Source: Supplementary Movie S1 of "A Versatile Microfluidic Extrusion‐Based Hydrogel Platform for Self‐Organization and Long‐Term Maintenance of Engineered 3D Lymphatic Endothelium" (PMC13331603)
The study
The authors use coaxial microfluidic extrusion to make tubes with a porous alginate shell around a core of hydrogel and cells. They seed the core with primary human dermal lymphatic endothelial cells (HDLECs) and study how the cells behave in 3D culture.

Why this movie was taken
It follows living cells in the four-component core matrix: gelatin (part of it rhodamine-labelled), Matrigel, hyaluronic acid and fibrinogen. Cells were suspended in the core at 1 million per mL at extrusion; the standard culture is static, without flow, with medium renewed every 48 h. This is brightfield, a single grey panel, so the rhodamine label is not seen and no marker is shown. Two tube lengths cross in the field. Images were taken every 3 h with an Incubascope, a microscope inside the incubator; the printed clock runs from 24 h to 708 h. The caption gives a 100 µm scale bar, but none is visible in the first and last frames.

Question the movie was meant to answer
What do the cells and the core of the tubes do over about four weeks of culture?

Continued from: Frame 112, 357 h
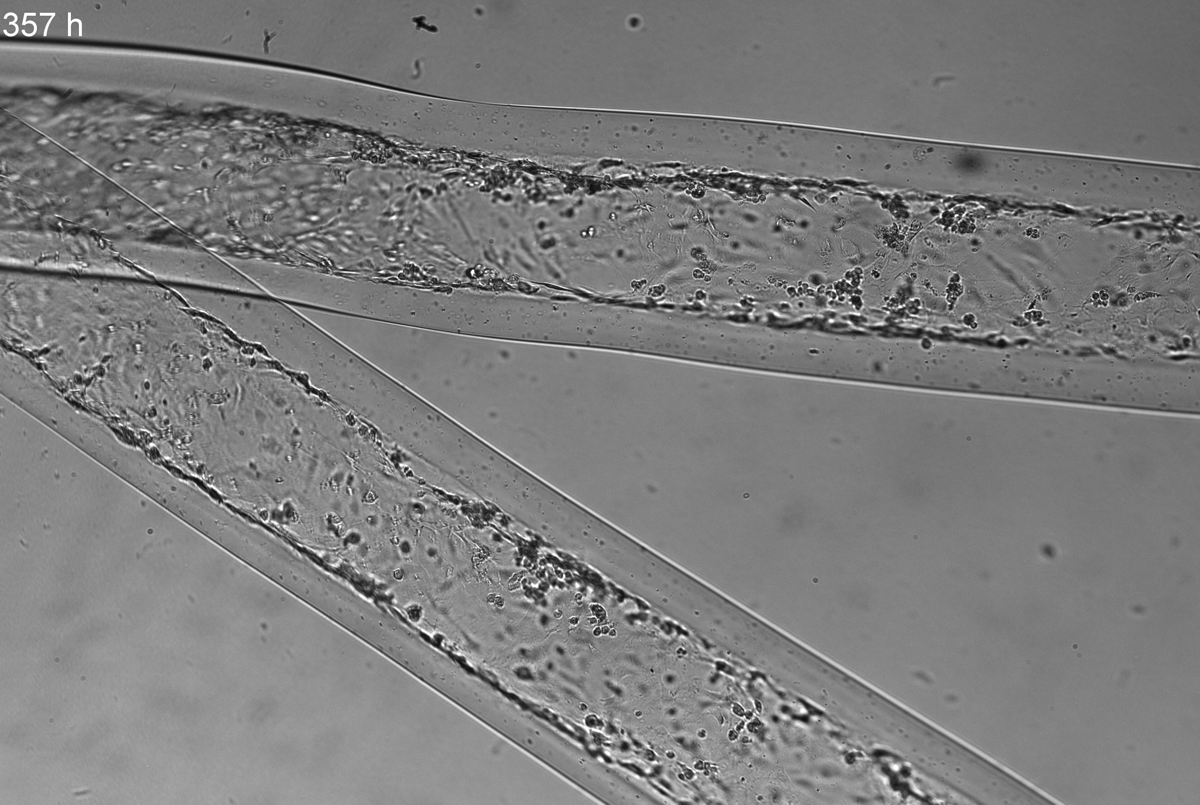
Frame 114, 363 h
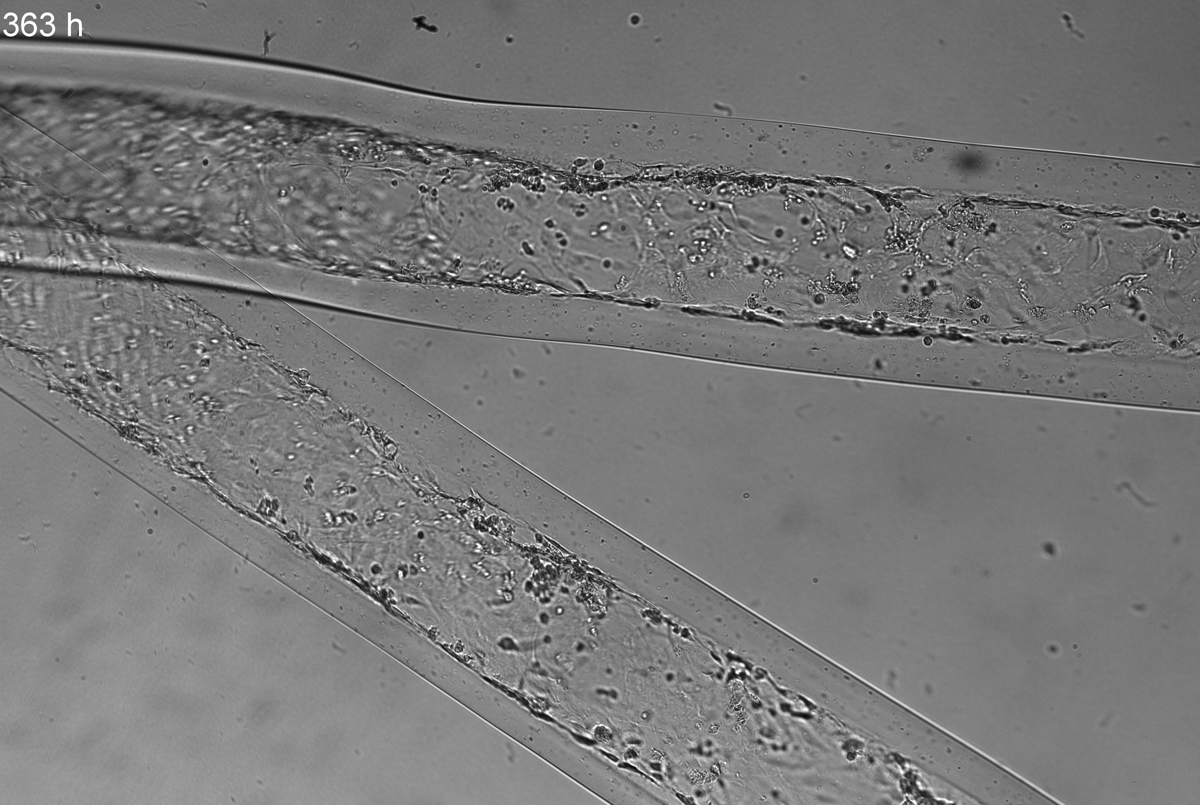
The endothelial cells probably still form a thin, spread layer at the core boundary, with clumps beside it, rather than a solid thick wall. As the focal plane shifts, the dark, beaded rows of 357 h resolve into finer, branched cells along the same borders, so that darkening was largely optical rather than growth of the lining. Flat, branched cells also show between the clumps in the initially sparse tube. Some clumps there look looser, while the large one beside the oblique tube's upper row stays put, supporting tethering.

In the initially sparse tube near the crossing, linked thin processes outline a rounded, smoother area at 360–363 h, with a small triangular cell on its upper margin. Allowing for the shift of the tubes, this arc lies where the curved strand of 345 h and its remnants at 354 h lay. The cells have therefore kept and reshaped the same edge for more than a day, which fits linked cells under junctional and actomyosin tension that re-form broken contacts. It is not proof of a lumen. The core keeps its width, so further compaction remains absent.

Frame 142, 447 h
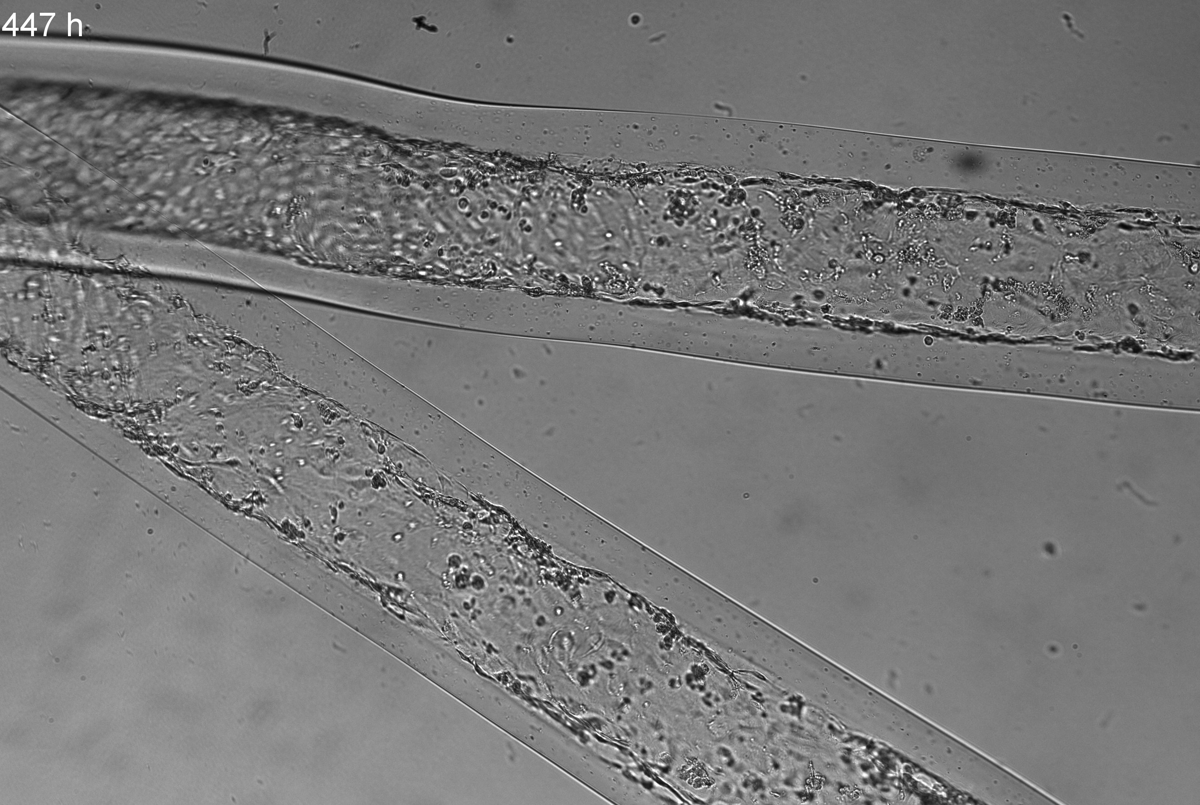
The endothelial cells are still holding the wall while renewing almost everything inside it, more than two weeks into culture without flow. In the initially sparse tube, the lower row now runs more continuously away from the crossing. The arc seen there at 363 h dissolves within about a day as elongated cells occupy the smooth area. A small branched cluster then persists nearby from about 390 h, at times linked to the lower wall by thin strands, which suggests that wall contact steadies it.

In the oblique tube, arms reaching inward from the lower row near 378 h are lost by about 405 h. The large clump beside the upper row tightens by 390 h, then disperses, so the tethering I inferred was temporary. Probably cells pull on neighbours and matrix until weak anchors release. Curved, whorled outlines there at 447 h could be spread cells or wrinkled gel.

Sustained remodelling shows that many cells remain active, though rounded cells of uncertain viability persist. The core keeps its width, and a lumen remains unproven.

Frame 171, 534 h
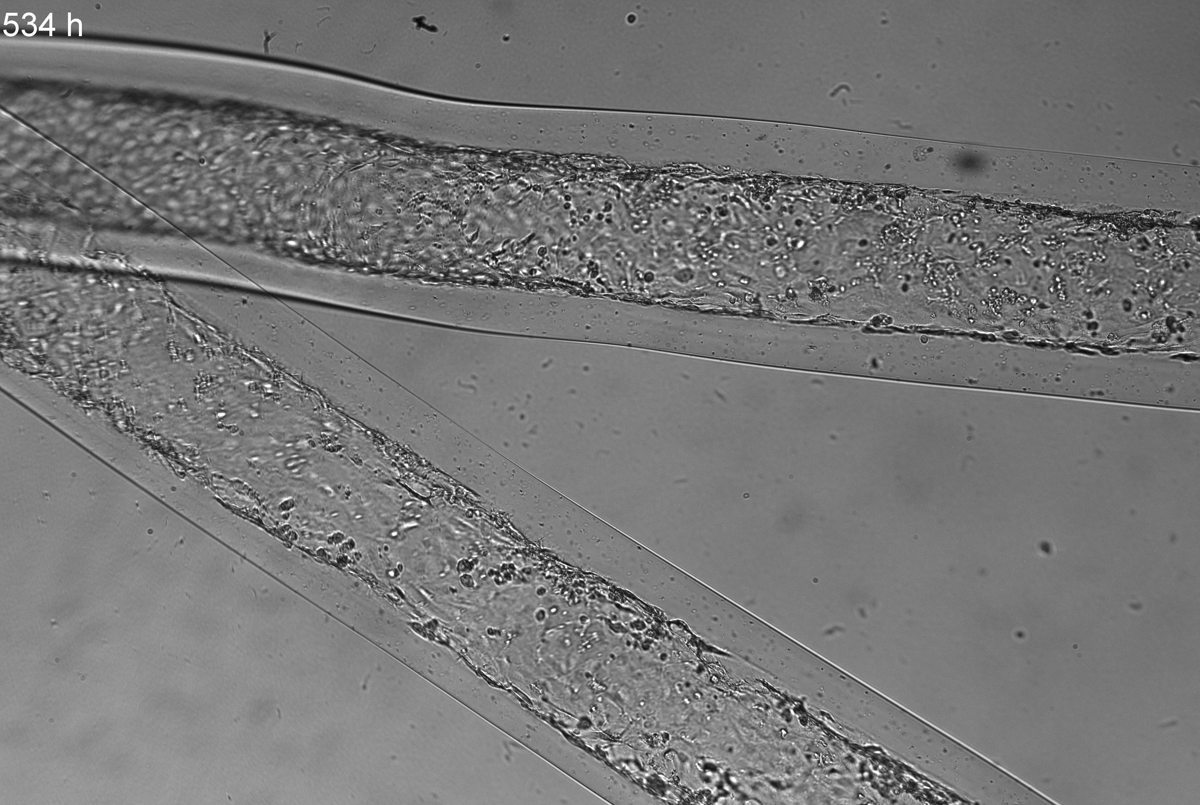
The endothelial cells are consolidating the wall into aligned, cable-like bands while the interior stays fluid. In the oblique tube by the crossing, the upper border was ragged at 447–462 h, with processes poking off it. From about 492 h elongated cells lie end to end there, and by 534 h they form thin, nearly parallel strands. Cells probably align along the stiff edge through adhesions, junctions and actomyosin tension, perhaps on matrix they have deposited; a refocus may sharpen this somewhat.

In the initially sparse tube, the big dark clumps largely give way to smaller groups and scattered round cells, again reversing aggregation. Near its bend, fine curved lines running across the tube become clearer from about 492 h and persist. They may be cells bent around the wall's circumference or wrinkled gel. The whorls in the oblique tube at 447 h have gone, so they were transient.

The core keeps its width, so this tension has not compacted the whole matrix. A lumen remains unproven.

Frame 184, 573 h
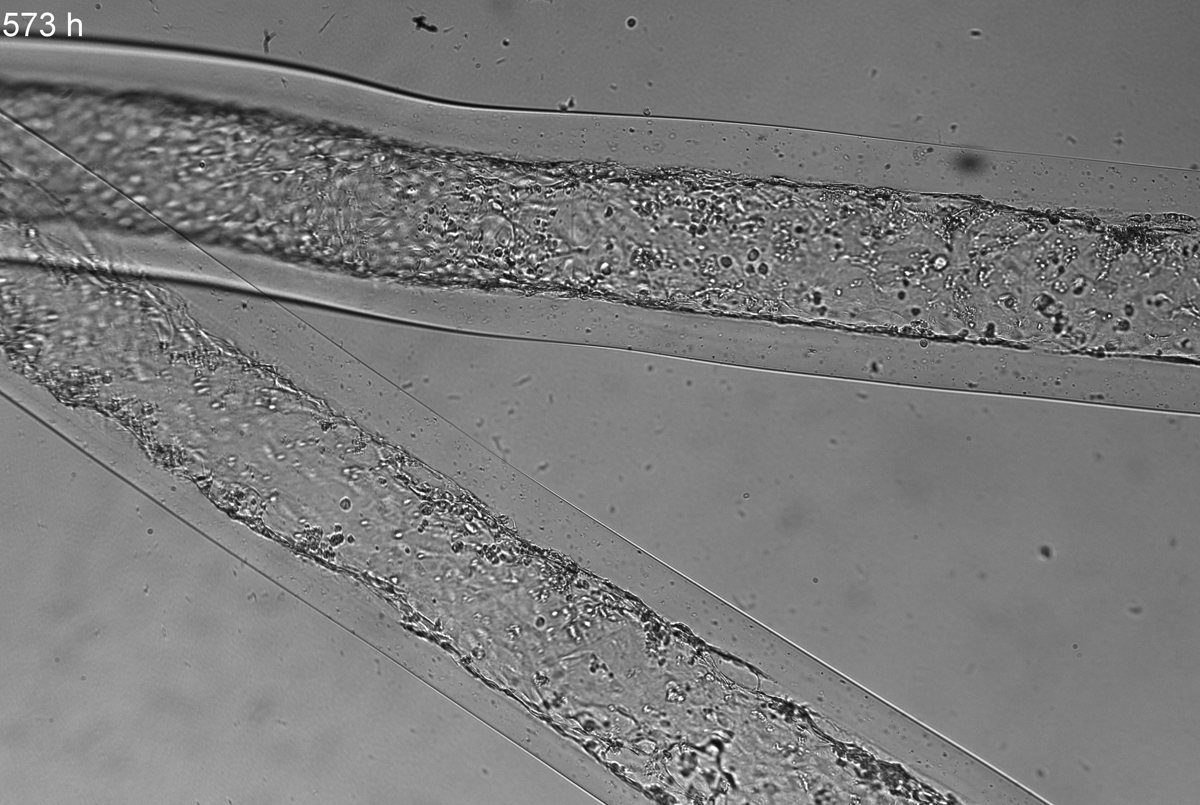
The endothelial cells keep the wall as their lasting structure, while loose clusters continue to move and the middle of the core opens up. In the oblique tube below the crossing, small granular groups that lay partly inside the core at 534 h gradually shift and scatter, and by 573 h most lie along the two borders, leaving a smoother central strip. Wall cells may be drawing in weakly attached cells or fragments, although drift in a softened matrix could do the same. The clearing does not establish a lumen. Far down the same tube, dark cells near the lower wall have linked into a branched figure around small smooth patches, so some interior cells are assembling rather than dispersing.

The parallel strands on the upper border last throughout, so this cable-like organisation is more stable than the interior bridges. In the other tube, the lower wall row stays thin and nearly continuous. The crosswise lines near its bend vary in sharpness but keep their place as nearby cells rearrange, which fits anchored circumferential cells or tension wrinkles in the gel. The tube leaves the focal plane there, so an optical contribution is possible. The core keeps nearly its full width, so the remodelling still has not become global compaction.

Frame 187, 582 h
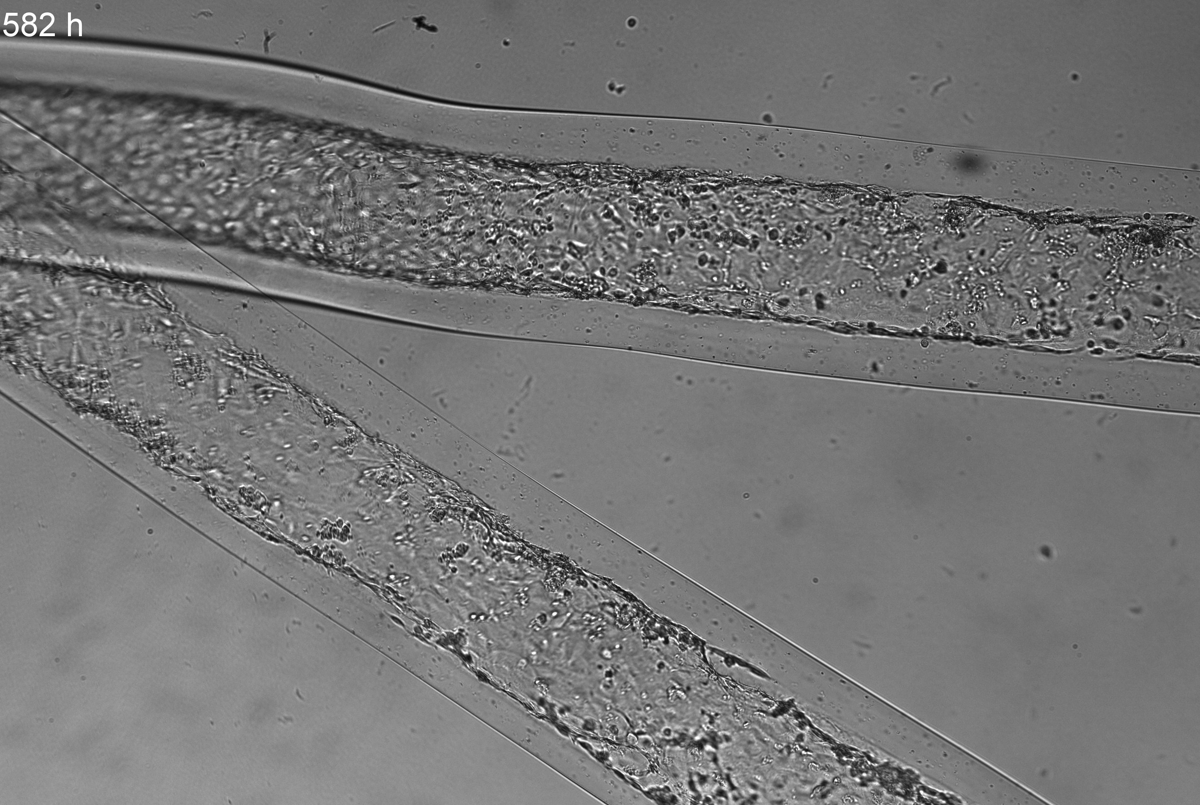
The endothelial cells are now rearranging the wall and the gel beside it locally, probably by pulling. In the oblique tube just below the crossing, the bundle of parallel strands on the upper border thins to a single fine line by 582 h, with denser cells on either side. Probably neighbouring cells contracted or slid apart along the edge, so the cable I called stable can also be remodelled within hours, although the wall is not broken. Farther down the same border, the row is split around a lens-shaped space, with a pointed cell on its shell side and fine strands on its core side.

Near the crossing, a granular group that hugged the upper border draws together and comes to lie slightly inside the core. My idea that wall cells were drawing such groups in does not hold here. Fine lines running partly across the core appear nearby from 576 h, resembling those at the other tube's bend. They could be wrinkles in a tensioned gel, newly oriented cells or diffraction near the overlapping tubes, and nothing here separates these. Near the lower border, round cells tighten into a grape-like cluster, perhaps poorly attached or dying. The core keeps its width, so any tension remains local.

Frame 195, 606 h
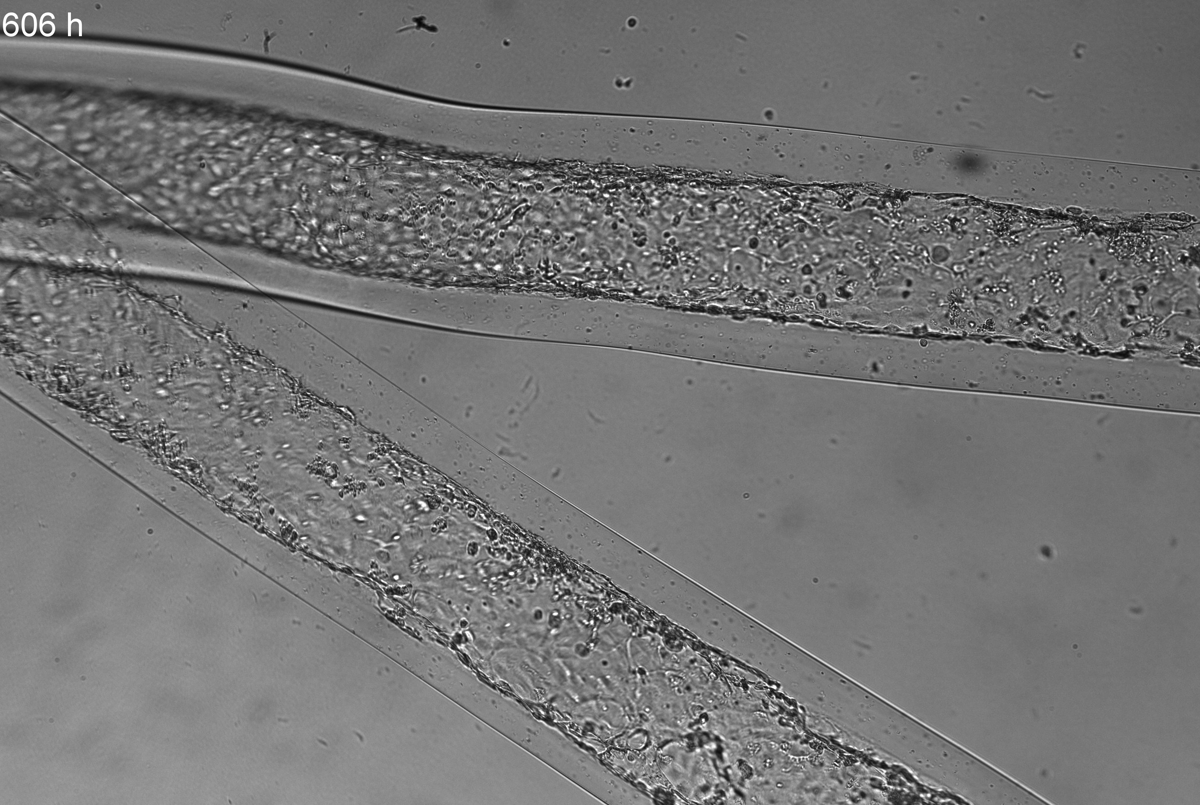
The endothelial cells keep the wall row while the groups beside it come loose, so the local pulling at 582 h was not the start of lasting condensation. In the oblique tube below the crossing, the granular group near the upper border stretches into a short band by about 594 h, then breaks into scattered pieces. The grape-like cluster leaves the lower border, moving inward by about a quarter of the core's width by 606 h and splitting into smaller groups from about 600 h. Small cells dot the strip that had cleared. Weak cohesion in a softened matrix, with pulls from neighbours, would explain such travel. The thinned upper border is again a continuous, beaded row, and the lens-shaped space farther down it has largely closed, so the wall recovers.

At the other tube's bend, the crosswise lines fade from about 591 h as cells form a curved band, so I overstated their permanence; released gel tension is possible, but focus also varies. Far down the oblique tube, the branched clump beside a smoother patch stays in place while its beads regroup, so it is more durable than the loose groups near the crossing. Core width is unchanged, and a lumen remains unproven.

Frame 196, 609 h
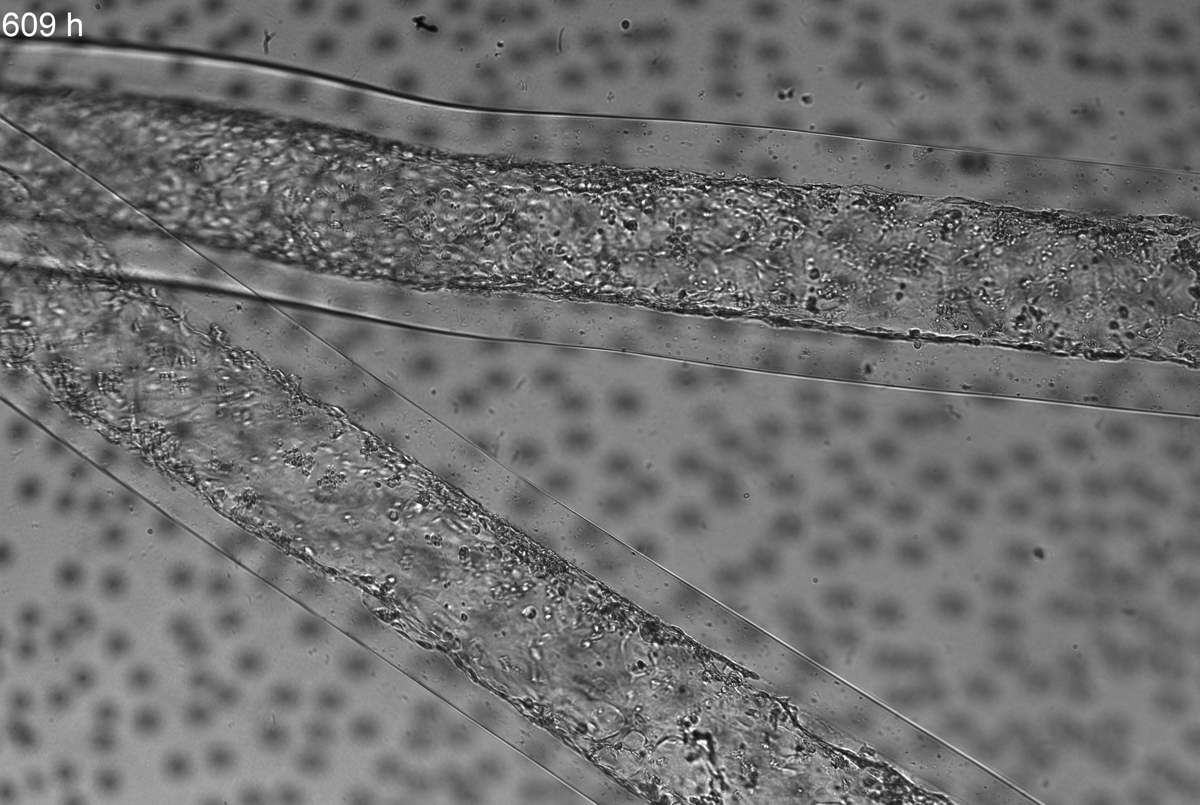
The endothelial cells hold their wall rows while the small groups inside the core keep reshuffling, so the slow balance of anchored lining and loose interior continues. The blurred dark spots now scattered over the whole field, including outside the tubes, are most likely condensation on the lid or dish after handling, not cells escaping through the shell.

In the oblique tube below the crossing, two neighbouring granular groups lie inside the core as separate rosettes and shift slightly. At least one of them is a piece of the grape-like cluster that left the lower border after 582 h, so those cells have stayed together loosely while moving away from the wall. Other cells still crowd the lower row where that cluster started. Farther along that border, two strands part around a lens-shaped gap and rejoin, showing that the wall row is several cells thick in places. The branched clump farther down also remains. Core width is unchanged, and a lumen remains unproven.

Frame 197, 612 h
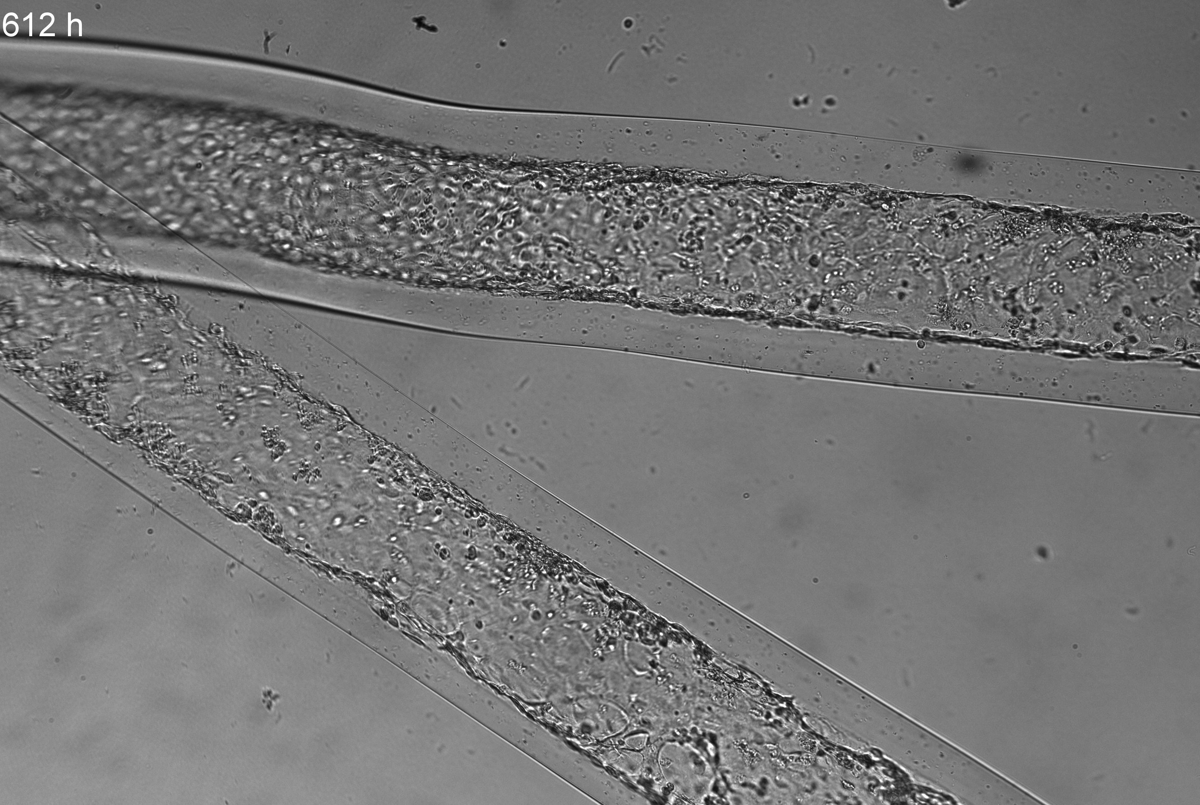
The endothelial cells keep their wall rows while clumps beside them are reshaped. The spots scattered over the field at 609 h have nearly all vanished together, which supports condensation rather than escaped cells. In the oblique tube, plump round cells now bulge from the lower border as a compact cluster. They belong to the group that already crowded this row at 606 h, not to the grape-like cluster, which has moved into the core as rosettes; clearer focus exaggerates the tightening. Along the same border, the lens-shaped gap has narrowed, with dark rounded cells beside it.

The two rosettes keep their identity but slide along the core relative to the wall, as expected for cohesive groups in a weak gel. Farther down, the branched clump has opened into a beaded arc around a smoother patch, with branched strands toward the lower wall forming a small loop, probably another tension-driven rearrangement. Thin, spread cells in the other tube are better resolved, not necessarily new. Core width is unchanged; the patch is not proof of a lumen.

